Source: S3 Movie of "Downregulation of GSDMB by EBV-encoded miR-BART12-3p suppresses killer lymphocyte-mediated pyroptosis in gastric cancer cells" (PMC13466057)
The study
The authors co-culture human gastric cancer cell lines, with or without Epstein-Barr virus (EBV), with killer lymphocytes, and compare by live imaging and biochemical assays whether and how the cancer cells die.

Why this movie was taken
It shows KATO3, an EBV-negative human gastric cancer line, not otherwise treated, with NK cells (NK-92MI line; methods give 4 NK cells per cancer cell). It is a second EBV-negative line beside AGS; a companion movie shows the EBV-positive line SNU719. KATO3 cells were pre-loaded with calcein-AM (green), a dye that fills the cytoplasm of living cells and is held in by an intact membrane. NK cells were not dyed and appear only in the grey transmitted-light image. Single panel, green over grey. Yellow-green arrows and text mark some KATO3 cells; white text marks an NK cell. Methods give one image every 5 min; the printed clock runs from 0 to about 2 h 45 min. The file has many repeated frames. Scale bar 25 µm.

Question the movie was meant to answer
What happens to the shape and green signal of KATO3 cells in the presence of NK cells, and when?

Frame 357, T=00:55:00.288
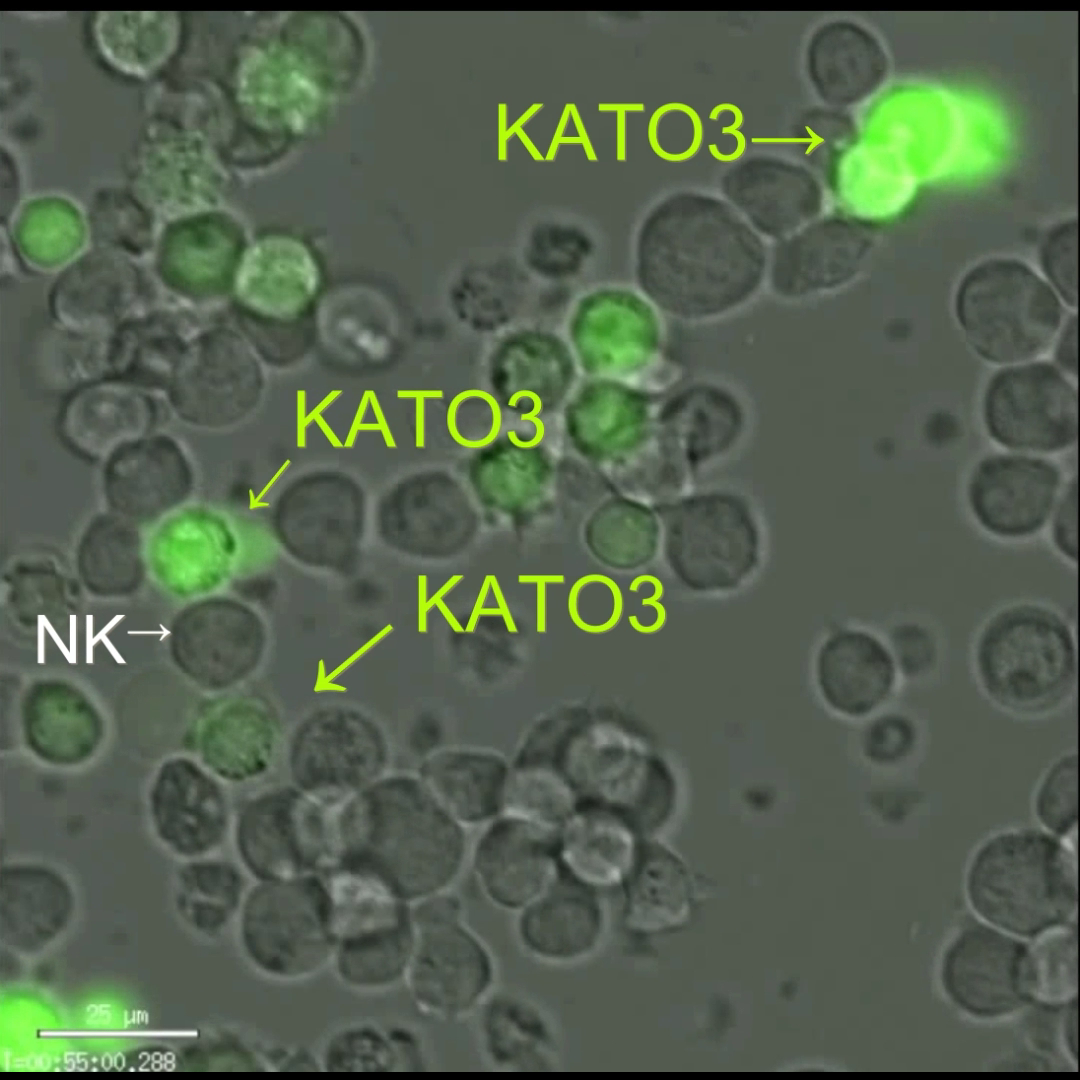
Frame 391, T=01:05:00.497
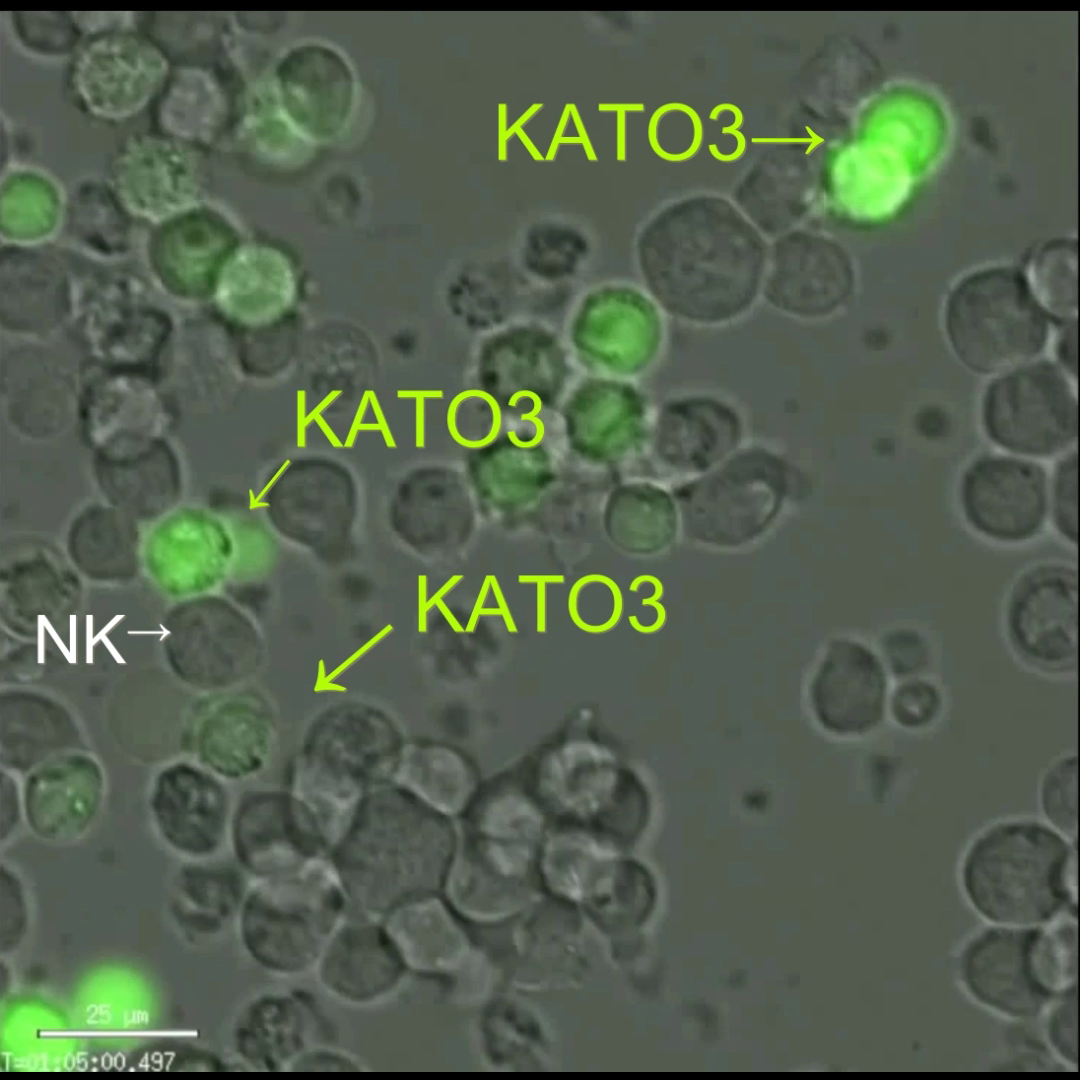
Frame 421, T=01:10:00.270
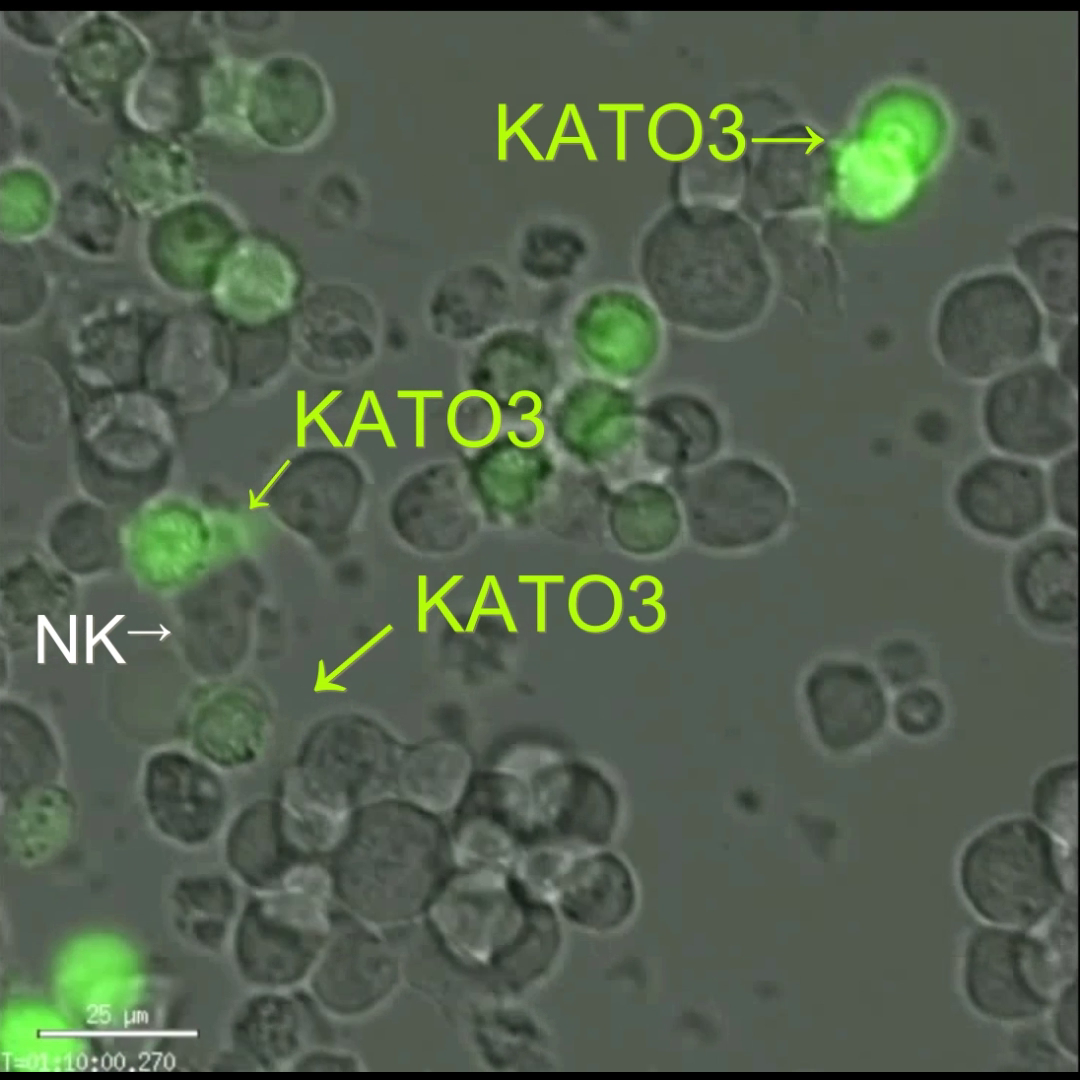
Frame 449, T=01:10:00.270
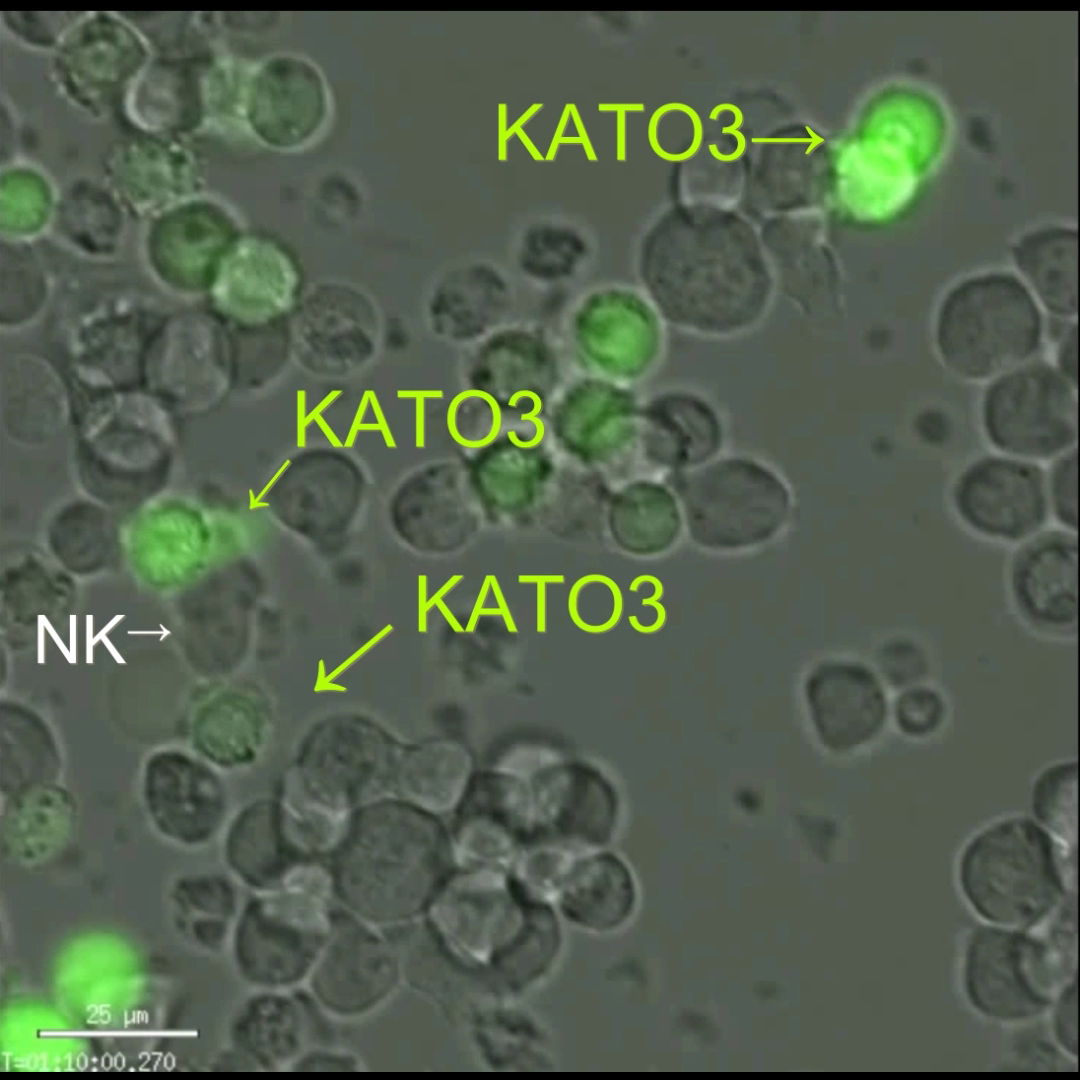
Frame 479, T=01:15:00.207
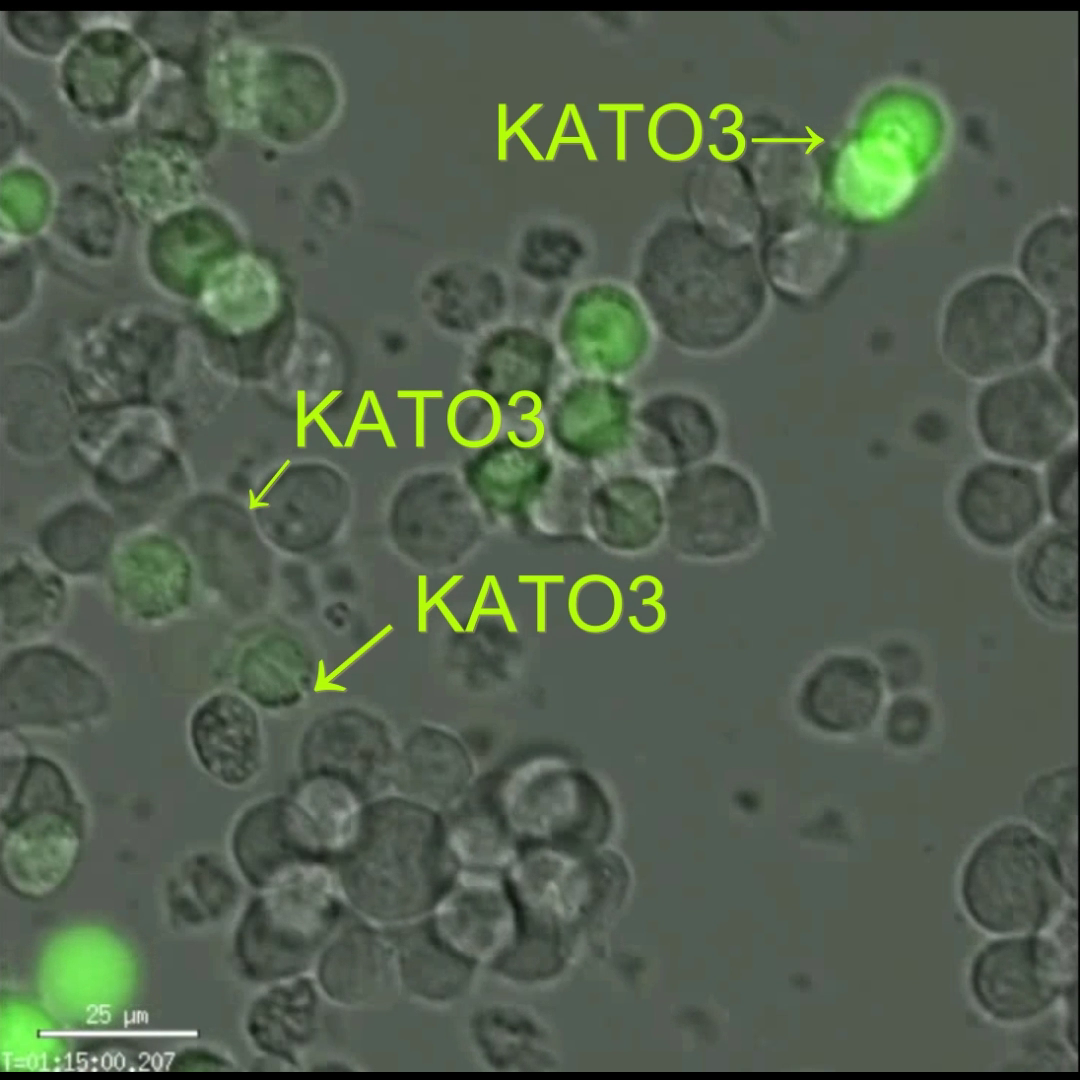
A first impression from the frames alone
Each body of the joined pair appears to lose a lobe, take a partial calcein drop, then hold its remaining dye: possible sublytic hits with membrane resealing. Seen: the large lobe on the larger body is present at 55 min (frames 335-357) and gone at 60 min (frame 372). The larger body, previously saturated, is then less bright than its partner. About 95 min later, between 2 h 35 and 2 h 40 min, the smaller body's lobe disappears and the smaller body dims, so the larger one is again the brighter. Neither body becomes a grainy ghost. Established: ESCRT-III and calcium-driven repair can reseal or shed membrane damaged by perforin, gasdermin or MLKL. Inference: each cell may have lost a leaky bleb at its neck and survived, so lobe loss here would mark escape from lysis. Early saturation hides the true size of the first drop.

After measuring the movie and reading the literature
One attacked cancer cell kept half its dye
Of two joined stomach-cancer cells attacked by NK cells, one (1 of 2) lost its balloon and about half its edge dye but kept the rest, while the other emptied to the level of a dead cell, and the retained dye does not show that the first cell survived.

No test of survival exists in this movie: there is no viability, calcium, pore or repair marker, no z-stack, and one image per 5 min. The one indirect test I had relied on, slow fading of the retained dye, came out against the claim.

The joined pair tells two stories. The larger body grows a lobe from 35 to 55 min; at 60 min it is gone. Its core is too bright to measure, but its unclipped rim away from the lobe falls by about 34-56%, depending on how the centre is set, while the partner's rim does not fall. That is a real loss of dye. It then fades without another step and stays smooth and round. Partial drop and retention are confirmed for this body: 1 of 2.

The smaller body does the opposite of what was reported. From about 75 min it dims while a blurred balloon swells beside it. When the balloon vanishes between 155 and 160 min, the body falls in the same step from 41.5 to 15, ghost level, and looks wrinkled and nearly colourless. Two images follow. It did not hold its remaining dye.

Does retention mean resealing? First, fading does not discriminate. From 65 to 165 min the larger body keeps 0.47, two cluster cells 0.48 and 0.49, and a dim ghost 0.36; an already emptied KATO3 cell keeps 0.54 from 75 to 165 min, when the larger body keeps 0.49. Second, in the AGS movie S1, 5 of 5 measured bodies drop and then sit on a plateau; in the two measured without clipping, 37% and 40% stays as the balloon goes. I infer that these cells are dead, so dye can remain in dead bodies. In favour of the larger body, it keeps about 44-66% of its rim signal, the most of any measured without clipping, and never looks like a ghost. I put sealing with survival at about a quarter, for this single cell.

Seen: balloon growth, balloon loss, and body dimming. Untested: burst or shedding, sealing, survival, and the pore-forming protein.

The paper prints this pair in Fig 1G, lobe present, with arrows for pyroptotic cells, and scores by ballooning. I found nothing in it on each body's fate or on repair. Recovery of tumour cells from sublethal lymphocyte hits is known (PMC8410835), as is ESCRT-linked repair. What is left is one ambiguous cell: a caution about scoring death by shape, not a new phenomenon.

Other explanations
1) Larger body only: balloon shed or sealed at its neck, cell survived, about 25%. For: largest retained fraction, smooth outline, no fast leak over 100 min. Against: fade no different from emptied cells; S1 bodies also plateau; clipped core; no marker.
2) Both bodies resealed and survived, under 5%: the smaller body emptied.
3) Lobe merely went out of focus or behind the body, about 5%: does not explain a rim loss with the partner unchanged; no free ball seen near the pair, but there are no z-stacks.
4) Saturation, bleaching or exposure alone, under 5% for the steps: partner unchanged. Bleaching probably explains the slow fade.
5) Perforin, gasdermin or MLKL damage: cannot be told apart here.

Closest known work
Nearest opened: PMC8410835 (by keyword). Same: lymphocyte hits on tumour cells can be sublethal; transient perforin-dependent calcium influx, 90% followed by survival. Differs: T cells, melanoma, calcium and nuclear reporters, no balloon or calcein history in the passages read.
PMC13396504 (opened by keyword): CHMP4B- and cholesterol-dependent repair, resistance to NK-92MI; population assays in the passages read.
PMC9622947 (opened by keyword): review; ESCRT sheds damaged membrane in pyroptosis and necroptosis.
PMC9592600 (abstract only): blocking ESCRT repair increases gasdermin-driven tumour pyroptosis.
Ritter 2022 seen only as a citation, not opened.
Left as new: one KATO3 body that ballooned and kept about half its rim dye; no new mechanism.

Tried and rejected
Bystander-rate fade as evidence of an intact membrane: withdrawn, because an emptied cell and a ghost fade at similar ratios. First tracker: seeds were misplaced and several tracks drifted, so its half-lives of 85 and 79 min are dropped; tracks were redrawn and checked by overlay. In a check, 'cluster low', 'round small', 'chain pale' and 'GHOST lower arrowed' slid off target and are not used; 'edge small' dips at the image border and is not used; 'chain dark' (0.40) lies next to a pale cell. Whether the two cluster cells are intact is unknown. My first values for the upper arrowed cell (84, 42, 25.5) were off-centre and are replaced by 97, 84, 26 at 65, 70, 75 min; the lobe spots in a check missed the lobe. Core intensity for the first drop: clipped. Red and blue as unclipped proxy: mixed with transmitted light. Searches on balloon rupture and partial calcein loss gave nothing closer. A whole-field S1 sheet was looked at but not used for counting.

